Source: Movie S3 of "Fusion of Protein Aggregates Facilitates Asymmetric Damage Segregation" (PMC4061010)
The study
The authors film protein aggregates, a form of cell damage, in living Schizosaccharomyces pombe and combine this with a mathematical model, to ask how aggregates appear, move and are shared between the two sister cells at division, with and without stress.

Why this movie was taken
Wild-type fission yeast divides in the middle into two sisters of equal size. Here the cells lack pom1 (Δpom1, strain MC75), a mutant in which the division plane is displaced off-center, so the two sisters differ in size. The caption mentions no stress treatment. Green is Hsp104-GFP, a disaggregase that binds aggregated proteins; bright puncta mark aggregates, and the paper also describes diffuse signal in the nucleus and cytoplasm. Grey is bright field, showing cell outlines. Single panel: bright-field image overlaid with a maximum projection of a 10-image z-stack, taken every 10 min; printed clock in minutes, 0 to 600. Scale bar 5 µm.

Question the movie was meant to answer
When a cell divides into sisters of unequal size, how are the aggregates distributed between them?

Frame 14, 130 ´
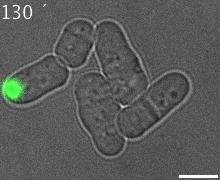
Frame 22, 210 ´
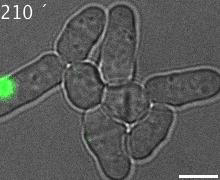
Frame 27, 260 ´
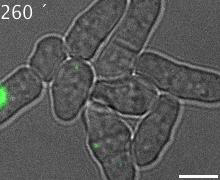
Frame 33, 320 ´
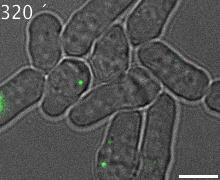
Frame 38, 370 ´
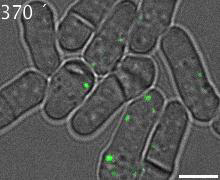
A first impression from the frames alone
The large aggregate may pass from old pole to new end without travelling, as the old tip grows past it and septa remove the cytoplasm behind it. Seen: after capping the free pole, the mass gains cytoplasm beyond it at 140-150 min, then stays roughly the same distance from the contact end to about 220 min while the free tip extends out of view. Each septum (110, 240, 370 min) cuts off the contact side. At 340 min the mass is at the field edge, close to where a septum is seen at 370 min. When a large mass reappears at 480-510 min it lies near the end of the far sister that faces the last division site. Inference: a nearly stationary aggregate can change pole identity across generations, so its inheritance by one pole would be temporary and a later off-center septum could place it in the short sister.

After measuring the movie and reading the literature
Big protein clump drifts toward newest division site
In the one fission yeast lineage that could be followed, a large protein clump that started in the free tip lay closer to the division site at each of three divisions, but it also shifted inside the cell and the far tip left the picture, so a full switch of ends is not proven, and such switches are already published.

What could not be tested comes first. The free tip leaves the field at about 160 min, the mass is out of sight from 350 to 410 min, and there is no wall or nuclear marker. Whether the aggregate truly ended nearer the new end than the old one, and whether tip growth carried past it, is therefore unproven. All of this concerns one lineage.

In that lineage the described positions are mostly right. A large Hsp104-GFP mass caps the free tip until 140 min, then has 2.4-3.1 µm of cytoplasm beyond it. Three of three septa cut off a contact-side sister without it, and each septum forms nearer to it: 6.7, 5.0, about 2.0 µm, the last extrapolated off-field. A mass of similar width is clear again at 480-510 min, about 2.2 µm from the septum-side end of the far sister. I judge it the same aggregate, 85-90% likely.

'Without travelling' does not hold. Between 130 and 150 min, with both tips in view and length unchanged (9.19, 9.24 µm), the mass shifts 0.6-0.7 µm inward relative to the cell body in six of six registrations; the step from 140 to 150 min alone is 0.9-1.1 µm. That is most of the 0.9 µm of cytoplasm first gained beyond it. It then drifts tipward. In the first cycle it kept with the tip while the cell grew by nearly 5 µm. A second large aggregate stayed within about 0.9 µm of its free end while its cell gained about 2.6 µm, so being left behind by the tip repeated in 0 of 1 further cells. In favour of a near-fixed mass, contact distance rose only about 1 µm in each of generations 2 and 3, and steps at 260-340 min were at most 0.33 µm.

The best account is slow movement within one compartment plus division-associated shifts. Its weak points are that one step is larger than the paper's diffusion predicts and that most steps are tipward, which contact-end growth could also produce.

The source paper supplies slow diffusion, rare crossing, little pole bias and random compartment assignment; its Δpom1 plot gives numbers, not positions. The nearest result is PMC5478097: wild-type aggregates stay at the old pole, occasionally migrate toward the new end, and pass to the new-pole cell. Here no handover was seen in three divisions. What remains new is at most one Δpom1 example and an untested growth-driven route, about 10%.

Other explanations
1. Stationary mass, old tip grows past it (first reader). Sole cause about 10%; contributor in generations 2-3 about 50%. For: net contact distance rose only about 1 µm per generation (7.65 to 8.61; 5.98 to 6.88). Against: the first gain of cytoplasm was mostly an inward shift (0.6-0.7 of 0.9 µm, frames 14-16); in generation 1 the mass kept with the tip; a second large aggregate stayed at its tip. Tip growth itself untested.
2. Mass still nearer the old tip because the far sister is short: about 15%. Untestable here. The 2 µm septum-side gap argues against it only if that sister has ordinary length.
3. The 480-510 min mass is a different aggregate: about 10-15%. Against: chord 24 px against 26 px; but it was out of sight 70 min.
4. Growth in generation 1 was at the contact end, so the mass was fixed near the old-tip wall then: about 50%, untested.
5. Drift, registration or display artefact explains the inward step: under 5%, since 6 of 6 boxes agree. The display is thresholded and saturated, so drawn size exceeds true size.

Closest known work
PMC5478097 (opened): wild-type S. pombe Hsp104-GFP aggregates stay at the old pole for many generations, occasionally migrate toward the new-pole end and then go to the new-pole cell, about once per 7.8 generations. Same: old-pole residence, then movement toward the new end, so inheritance is temporary. Differs: wild type, microfluidics, large n; here one cropped Δpom1 lineage with no handover seen (0 of 3 divisions). Left as new: at most a Δpom1 example, and an untested growth-past-the-aggregate route, which the retrieved passages do not discuss.
PMC4061010 (source, opened): random compartment assignment; no multi-generation position trace.
PMC3636022 (opened): E. coli aggregates at poles and mid-cell by diffusion and nucleoid occlusion; analogous only.
PMC5597794 (not opened; search opening only): the authors' short piece on the same study as PMC5478097.

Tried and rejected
Wall shoulder as a fixed landmark: may be a newly rounding end. Movies S1 and S2 as multi-generation controls: too short. Tip growth after 170 min and far-sister length: off-field. Mass diameter as true size: saturated display. Circle fits in frames 1 and 3: failed, so frame 1 uses the a check centroid. Cell length at frame 15 (9.66 µm): tip touches the frame edge, so the apparent shortening to frame 16 is not used; frames 14 and 16 are. Registration in frames 16-18 is weak on the cell body (r 0.48-0.59), and steps 21-23 and 26-27 are unreliable (clipped mass, rotation).

